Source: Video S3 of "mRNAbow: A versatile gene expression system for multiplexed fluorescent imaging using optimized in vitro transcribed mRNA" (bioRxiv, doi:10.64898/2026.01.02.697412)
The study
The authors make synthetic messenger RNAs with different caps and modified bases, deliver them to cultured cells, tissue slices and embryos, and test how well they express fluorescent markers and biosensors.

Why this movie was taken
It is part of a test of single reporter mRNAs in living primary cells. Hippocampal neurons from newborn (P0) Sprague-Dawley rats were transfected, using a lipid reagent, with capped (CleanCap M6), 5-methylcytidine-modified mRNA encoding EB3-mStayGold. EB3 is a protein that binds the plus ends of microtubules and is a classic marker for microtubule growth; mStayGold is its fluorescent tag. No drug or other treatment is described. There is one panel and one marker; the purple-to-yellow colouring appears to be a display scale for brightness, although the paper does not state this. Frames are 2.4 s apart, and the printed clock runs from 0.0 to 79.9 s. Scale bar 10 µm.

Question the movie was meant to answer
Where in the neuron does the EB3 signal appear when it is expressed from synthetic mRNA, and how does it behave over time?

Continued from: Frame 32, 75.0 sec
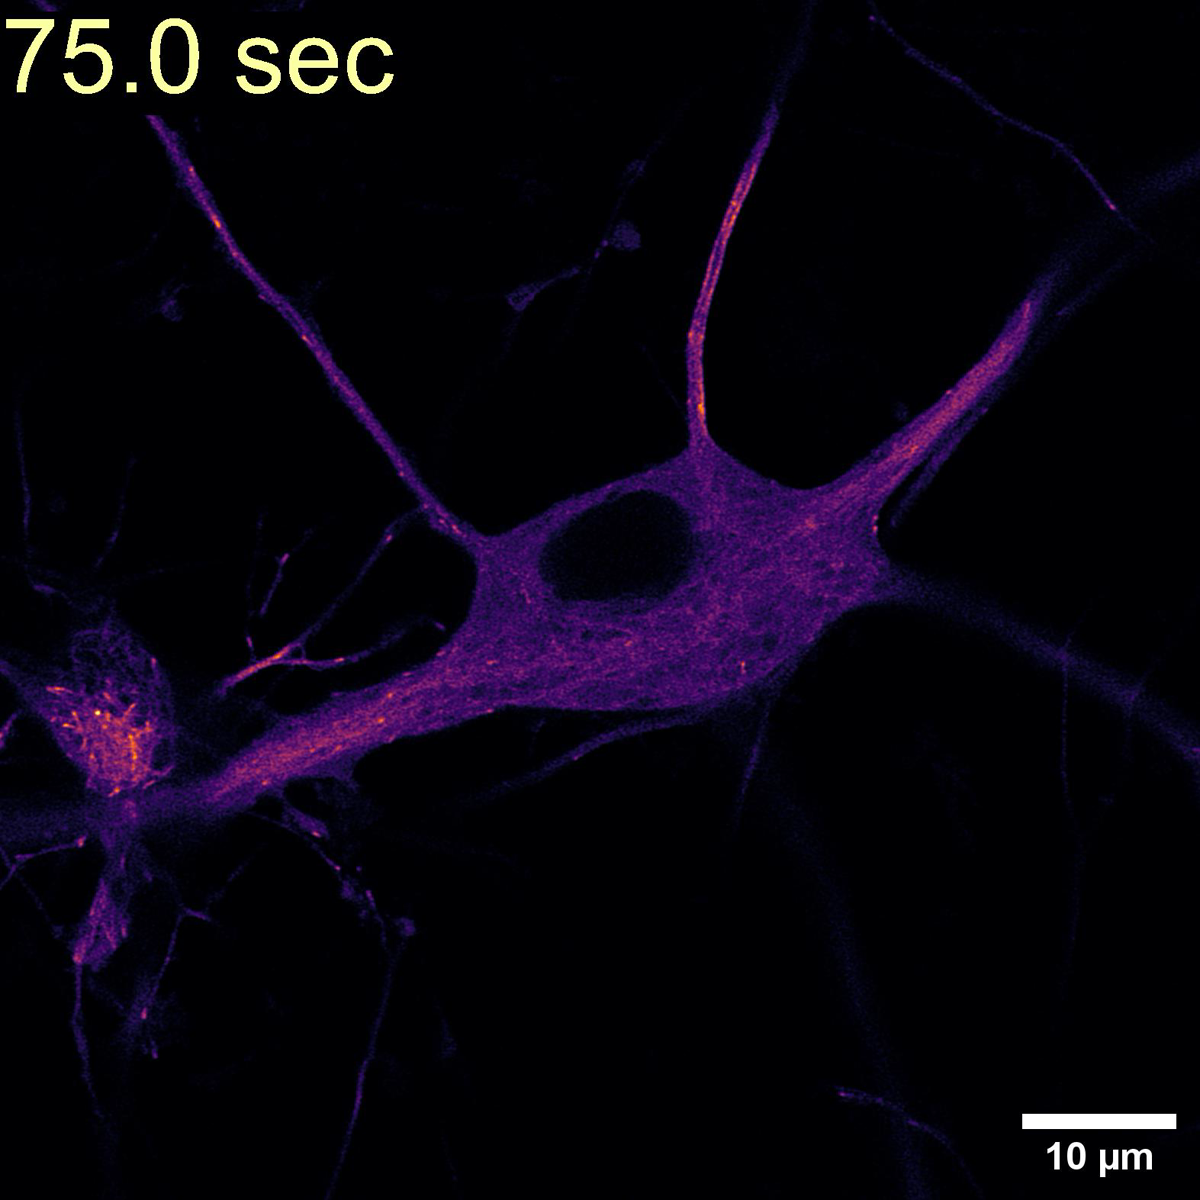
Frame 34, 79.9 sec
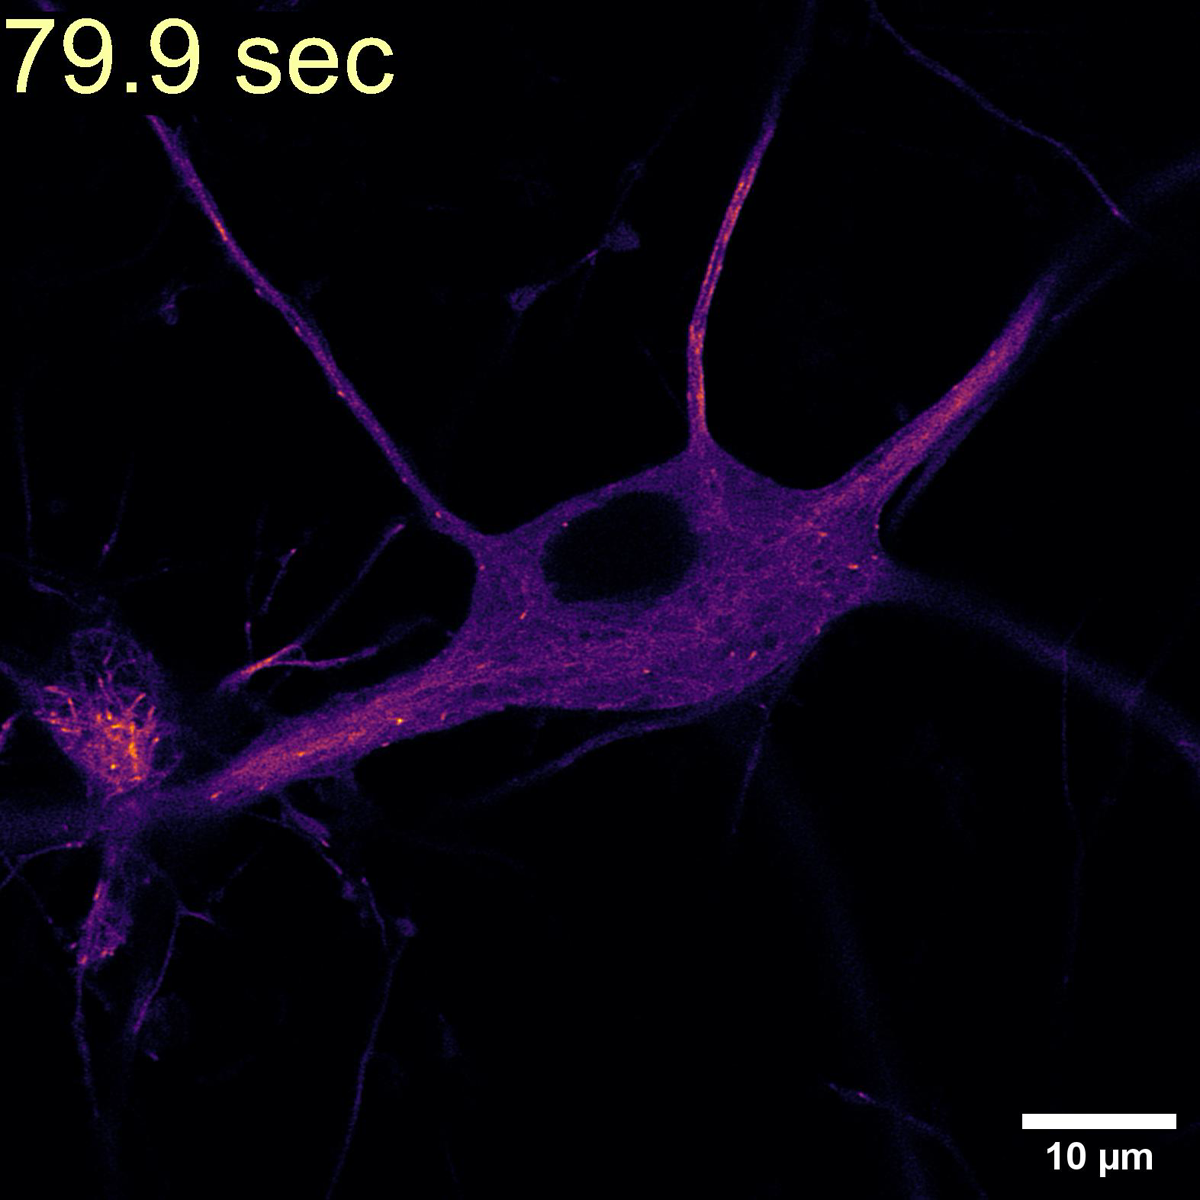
The neuron is still growing microtubules at the end of the recording. In the small branched neurite, an EB3 comet advances steadily along the arm toward the soma's upper side, about 1 µm in 4.9 s (roughly 0.2 µm/s), reaching near its tip. In the short side process above, the stalled comet rounds the bend and moves on by about 0.7 µm, mostly in the last step, so it had paused and kept its cap.

In the thick process, the long-running comet moves about 1.1 µm closer to the soma. It has now covered roughly 9 µm in 48 s at a nearly constant 0.19 µm/s, so some plus ends grow for most of a minute without stopping. Others farther out step outward, in keeping with the mixed polarity of a dendrite.

Several sharp EB3 spots appear in the soma within 2.4 s, around the nucleus and near the cell margin. Unsynchronised growth would rarely do this, so a small focus shift probably contributes. In the neighbouring structure, comets extend farther into its looped outer network, while in the process below it the leader fades, probably losing its cap or leaving focus.

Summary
The neuron continually renews its microtubules, and EB3-mStayGold made from the synthetic mRNA reports this by binding growing plus ends. From other work, EB3 recognises the GTP-like cap and leaves as the lattice matures, so comets fade when growth stops. By 9.7 s, EB3 dashes were moving along their own axes, mostly at about 0.1–0.3 µm/s, while the cell kept its shape. Between 14.5 and 33.9 s, comets skirted the nucleus, followed one another through a narrow process and entered a branch of the small neurite; by 53.2 s both its arms carried comets. In the long thin neurite and the thick process, comets ran both toward and away from the soma through much of the recording, whereas in the narrow neurite just beyond the nucleus the traceable comets ran only outward. Many comets lasted seconds, but one in the thick process ran about 9 µm toward the soma from 31.5 to 79.9 s. The neighbouring structure kept sending plus ends toward its looped edge. Focus changes probably hid or revealed some comets.

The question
The movie answers the question clearly for this one neuron. EB3 fills the cytoplasm of the soma and processes, is excluded from the nucleus, and concentrates in short comets in the soma, neurites and branches (0.0 s onward). Faint continuous streaks suggest additional lattice binding. The comets advance, fade and are replaced, as a functional plus-end marker should; clear runs are visible at 9.7, 24.2, 33.9, 43.6 and 65.3 s, and activity persists to 79.9 s. Without a tubulin label, drug or comparison construct, the movie only partly tests microtubule specificity, and cannot show how the mRNA's cap or modified base affects expression. Process identity also remains inferred.

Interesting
1. Neurites of one cell differ in comet direction: the thick process and the long thin neurite carry both directions, the narrow neurite beyond the nucleus only outward ones. This could mean dendrites and an axon. I am confident of the directions, less of the identities, because neurites of young hippocampal neurons are also mostly mixed and some axon-like ones are nearly uniform before an axon is specified (PMC12718633). MAP2 and ankyrin-G staining of the same cell would test it. The opposing comets among the fine strands below the thick process lie on separate strands, so they do not show mixed polarity.

2. The neighbouring structure holds looped microtubules, and one plus end followed its margin (75.0 s). Its edge may bend growing microtubules; looped microtubules also occur in enlarged growth cones (PMC1940000). The loops are clear, but the cause and the structure's identity are guesses. Actin and membrane labels, plus mild actin disruption, would test whether the edge guides growth.

3. Plus ends differ widely in how long they grow. The long-running comets kept about 0.19 µm/s for over 40 s in the thick process and the long neurite, while one in the short side process stalled at a bend and resumed (65.3–79.9 s), and an earlier one there stopped at the far end. Long runs may belong to microtubules in parallel bundles, and geometry may pause the others. I am fairly sure of the runs, less of the causes. Faster volumetric imaging with a tubulin label, at several mRNA doses, would separate true pauses from focus changes and EB3 overexpression effects.

